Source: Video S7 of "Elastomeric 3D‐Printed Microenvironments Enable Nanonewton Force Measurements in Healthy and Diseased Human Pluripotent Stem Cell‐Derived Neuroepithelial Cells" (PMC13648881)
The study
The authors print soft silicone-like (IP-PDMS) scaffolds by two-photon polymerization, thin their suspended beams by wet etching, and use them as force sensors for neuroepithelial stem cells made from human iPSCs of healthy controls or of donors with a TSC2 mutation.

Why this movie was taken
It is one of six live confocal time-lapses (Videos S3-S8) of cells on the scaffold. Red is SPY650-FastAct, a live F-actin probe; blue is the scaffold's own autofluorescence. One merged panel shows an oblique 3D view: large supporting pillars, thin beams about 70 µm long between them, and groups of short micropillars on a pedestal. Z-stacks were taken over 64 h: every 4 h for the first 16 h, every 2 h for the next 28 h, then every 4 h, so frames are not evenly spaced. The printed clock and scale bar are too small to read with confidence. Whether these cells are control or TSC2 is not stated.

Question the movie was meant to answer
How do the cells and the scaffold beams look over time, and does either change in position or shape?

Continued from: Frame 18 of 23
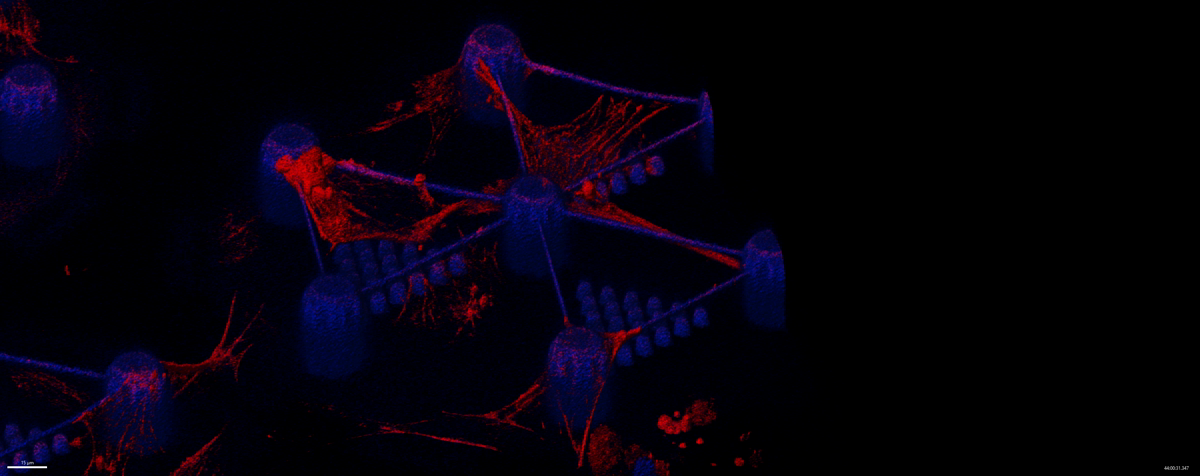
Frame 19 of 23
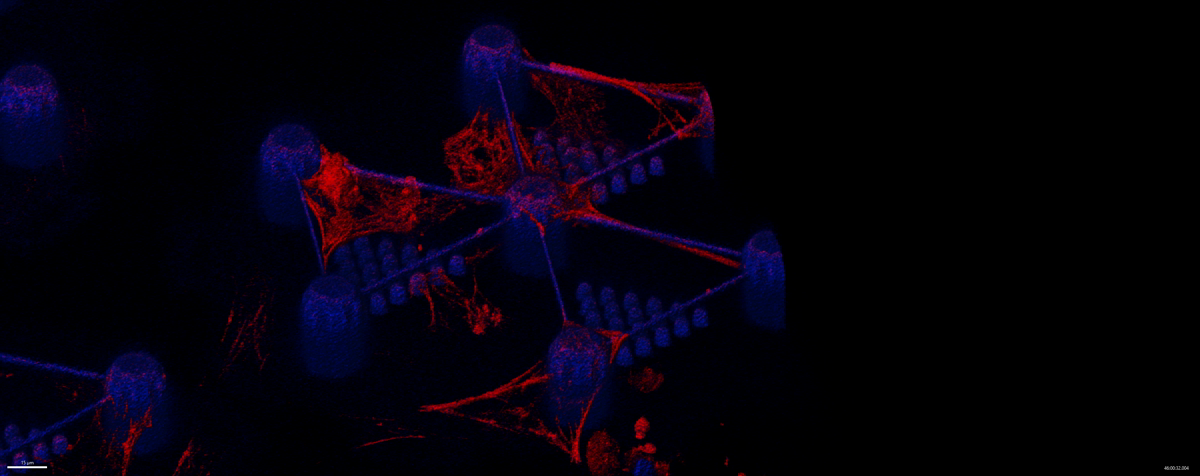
Within about two hours, the top pillar's cells have regained the upper beam and reached the next pillar along it. Actin now follows the beam and splits at its end into several cables with a concave rim, while the former sheet is reduced to sparse mesh and the micropillars show through. Tension has probably shifted to this new edge. The upper beam, bowed by about 1.5 µm at the last scan, is straight again, and its side beam has also recovered. Most of the bend was therefore reversible, which fits cell pull rather than permanent damage. The new cables do not bend the beam, probably because they run along it to the rigid pillars and no taut sheet now drags it sideways.

On the opposite flank, the tapered process is gone and an actin mesh with rounded openings sits against the side beam and central pillar, probably the same cells re-spreading, though new arrivals are possible.

The older sheet has reversed its last advance. It has lost its cable to the central pillar, filled its hollow with mesh and pulled a pointed tether further down the side beam, so reach is traded for anchorage.

The floor cell now sends two strands to the lower pillar, strengthening its attachment. The neighbouring pillar has lost its spread actin and branching process, so that spreading was transient.

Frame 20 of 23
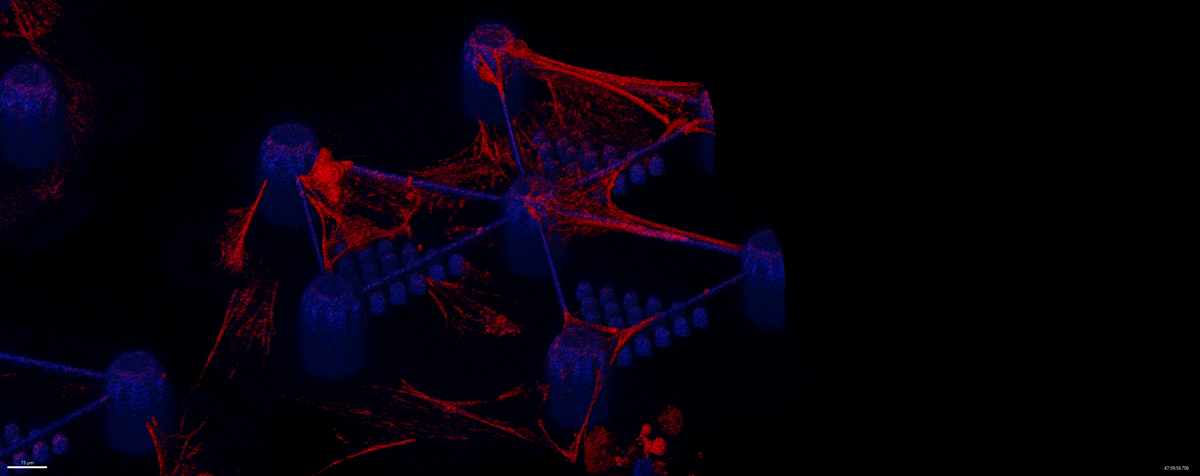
Over about two hours, the top pillar's cells have consolidated their hold rather than swapping it again. Several thick actin bundles now run from the pillar's cap to the next pillar, a new patch grips the top of the side beam, and sparse mesh has refilled the bay. The cables have probably been reinforced under sustained tension, although brighter imaging may add to their apparent thickness. The upper beam remains straight, so these cables probably pass their load to the rigid pillars at their ends rather than across the beam.

The bridge has broadened over the central cap and sends a concave cable to the micropillar-side beam above it, showing that hold on the cap is reversible, unless other cells have joined. Its own beam now bows about 0.4 µm toward this concave edge, the first measurable pull on it. The opposite flank's rounded mesh has opened into strands reaching toward the older sheet, and the side beam there bends 0.3 to 0.5 µm out toward these strands, so cells outside the bay are probably pulling; a true junction with the older sheet cannot be established.

The older sheet has hollowed around a dense body, while a new process descends its pillar's outer face, so its holdings are redistributed. The floor cell's upper strand now stops short of the lower pillar, which again makes that attachment look transient.

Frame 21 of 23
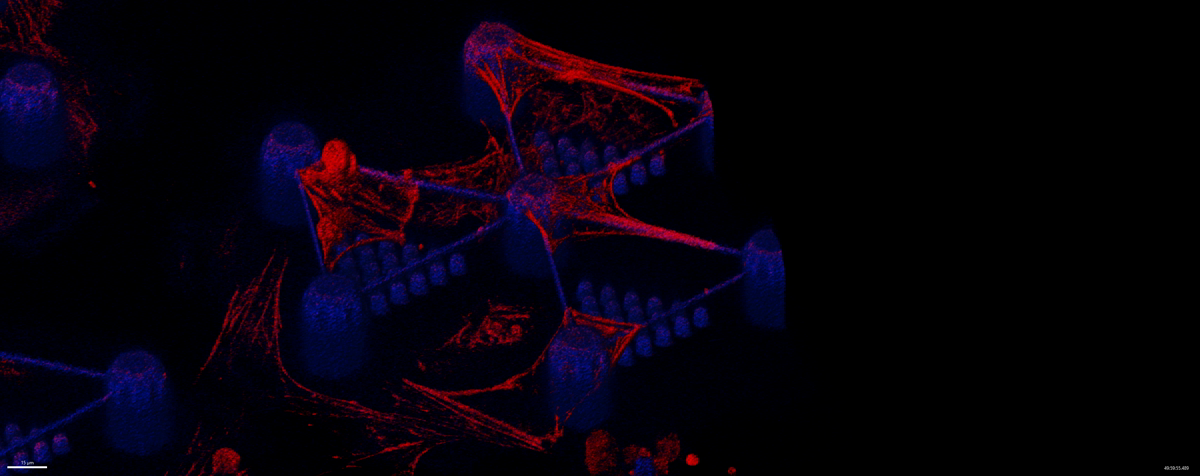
Over about two hours, the older sheet has rebuilt its suspended web while its dense body has rounded into a ball bulging above the upper beam beside the pillar cap. Mitotic rounding, local contraction or early death could each produce this; two-hour sampling may miss a division. Near-parallel actin strands now cross the former hollow, ending in concave rims held at both beams and by the micropillars, so the web looks tensioned, yet its beams bow by no more than about 0.3 µm. The process down its pillar's outer face is gone.

On the floor, cells form a longer, arched span of aligned actin, perhaps through contact between neighbours, and an upper strand again reaches the lower pillar. Another cell has released the micropillars and become a compact mesh, probably by contraction after losing adhesion.

The top pillar's main cables persist, supporting stable anchorage, and its side-beam patch has become a taut concave edge. The upper beam stays nearly straight, while the side beam is still drawn about 0.4 µm outward, toward the mesh on the opposite flank, which suggests that this mesh outpulls the sheet within the bay. The bridge has gathered into a thick bundle on its beam and gained a strand on the central pillar's lower beam; its own beam keeps a bow of about 0.3 µm.

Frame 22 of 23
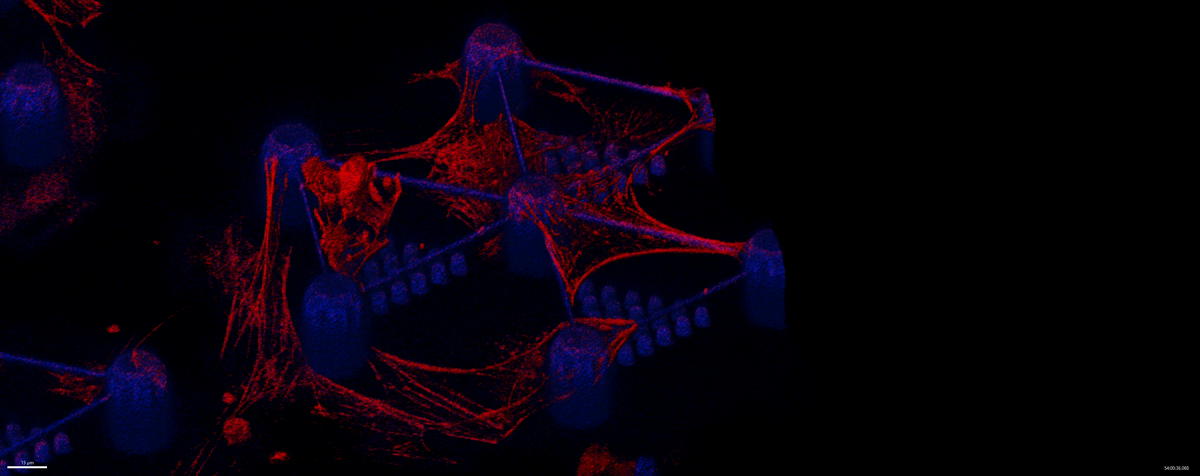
Over about four hours, the top pillar's cells have released the thick cables along the upper beam and shifted their hold to the opposite flank. A dense actin mesh now fills the space beside the side beam and central pillar, and its concave rim stretches toward the older sheet. This corrects my reading of those cables as stable anchorage. The cells probably pulled free and re-spread where protrusion found new footholds, though new arrivals could contribute. The upper beam was already nearly straight, so their release produces no recoil, and the side beam has returned to straight.

The older sheet's taut web has collapsed into lumpy, actin-rich masses with loose fragments and only a few struts. Contraction after adhesion loss or cell death fits better than simple mitotic rounding, but neither division nor death is confirmed.

Long bundles now descend that pillar's outer face to the floor cells, whose arched span curves round to the lower pillar, suggesting tension shared between levels. The bridge has widened into a sheet between beams on either side of its own, bordered by thick concave cables. From above, both outer beams bend toward it by about 0.5 to 0.6 µm while its own beam is almost straight, as expected if a contractile sheet pulls its edges together and loads its middle evenly. A small taut sheet at the lower pillar also bends the micropillar-side beam by about 0.5 µm near its hold.

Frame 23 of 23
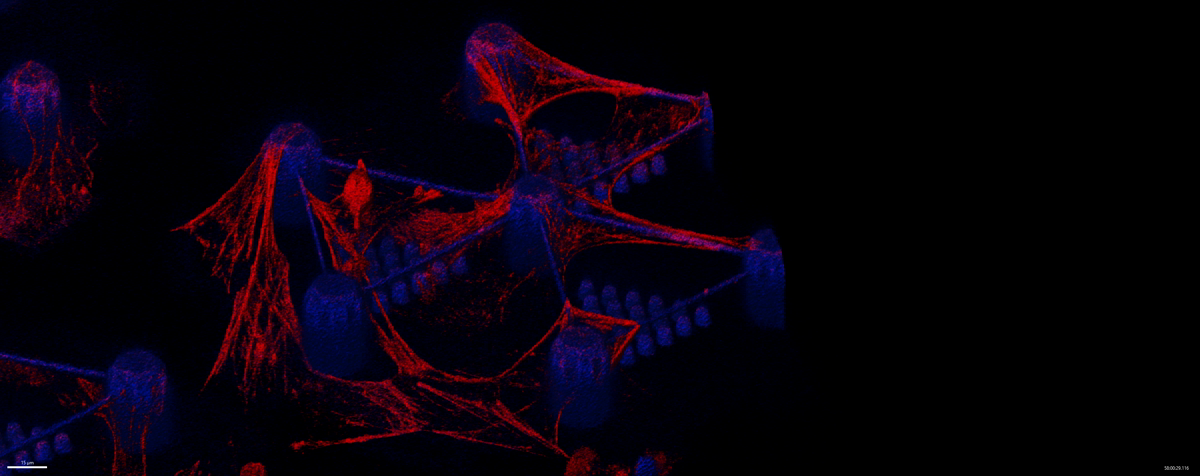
Over the final interval of about four hours, the older sheet's collapsed masses have resolved into taut struts from the side beam to the micropillars and a compact body with two opposing processes, still thinly tethered. This weakens wholesale cell death as the explanation for the collapse, though some cells could have been lost. More actin now fans from that pillar's cap down its outer face, so cells probably moved their traction there.

A new cable links the micropillar struts to the floor cells, whose arch still reaches the lower pillar, extending the tension path between levels.

The top pillar's cells have regained thick upper-beam cables with a concave rim and emptied the opposite flank. The upper beam bows again by about 0.7 µm and the side beam by about 0.5 µm, both toward the concave rim, so inward pull returns with this new edge. Mesh now lies along the micropillar-side beam at the central pillar, perhaps from the emptied flank. The bridge has released the lower beam, which has sprung back nearly straight, and narrowed to a wedge.

Across the movie, cells repeatedly re-anchor, and the soft beams bend toward them by up to about 1.5 µm and recover, while a beam that no sheet spans stays straight.

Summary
Human neuroepithelial stem cells hold themselves on the scaffold by balancing adhesion, actin-driven protrusion and probable actomyosin tension; adhesions and myosin are not labelled. SPY650-FastAct shows only scattered spots and patches at 0 h. By about 12 h, cells send an actin cable from a pillar, and by 22 h they form a suspended sheet between two beams, bowing the side beam by about 0.6 µm. From about 28 to 46 h, they repeatedly release and regain anchorage, often within one 2-h interval. Fans, struts and concave sheets come and go at several pillars, and a bridge reaches the central pillar at about 40 h. Bending peaks at 42 to 44 h, when the top pillar's upper beam bows about 1.5 µm, and it is straight by 46 h. At 54 h the older sheet has collapsed into lumpy masses. By 58 h it has resolved into struts and a compact body, while bundles link its pillar to floor cells and a long arch reaches the lower pillar. Probe loading and brightness changes may explain part of the apparent actin gain. Times follow the printed clock, which ends at 58 h.

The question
Yes, both change. Cells change shape and hold: compare the sparse start (frame 1), a tethered sheet (11), fans and struts (15), and cables linking scaffold to floor (23). Individual migration is unclear, because cells cannot be separated or followed reliably between samples. Pillars keep their layout apart from small offsets that resemble drift. Thin beams bend and recover. The older sheet's side beam bows about 0.6 µm (frames 6–9), relaxes (11), then bows 0.9 µm (15–16). The top pillar's upper beam bows in frames 16–18 and 23 and is straight in 19–22. Bends run toward attached cells, appear in the scaffold signal both obliquely and from above (Videos S8 and S4), and are absent from a beam no sheet spans, so cell pull is the likely cause. Two cautions remain: the upper beam stayed bowed at frame 18 with no visible hold, and attached cells sometimes bent nothing. Forces are not calibrated here, and any control–TSC2 difference is untested.

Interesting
1. Anchorage and bending are both reversible, and the same places are regained: the older side-beam hold (frames 11–12) and the upper-beam hold (18–19, 22–23). Sheets that fill a bay bend its beams most, whereas cables running along a beam between pillars leave it straight (19–21). The beams may therefore report sideways pull and miss tension carried along them. I am confident of the bending, less so of this rule. Faster imaging with labelled myosin and paxillin, plus a myosin inhibitor, would test it.

2. Cells on the floor and scaffold become joined by long actin tracts (frames 22–23), perhaps a shared tension network. The apparent connection is fairly clear; true junctions and force transmission are uncertain. Cadherin labelling, laser cutting of one cable and recoil measurements at both ends would test it.

3. The older sheet's rounded body (frame 11) later flattens, and after the late collapse a compact body with two opposing processes remains (23). Rounding may therefore be a reversible contractile state, or include unseen division; confidence is low, and these may be different cells. Live DNA and caspase reporters, imaged every few minutes, would separate contraction, mitosis and death.

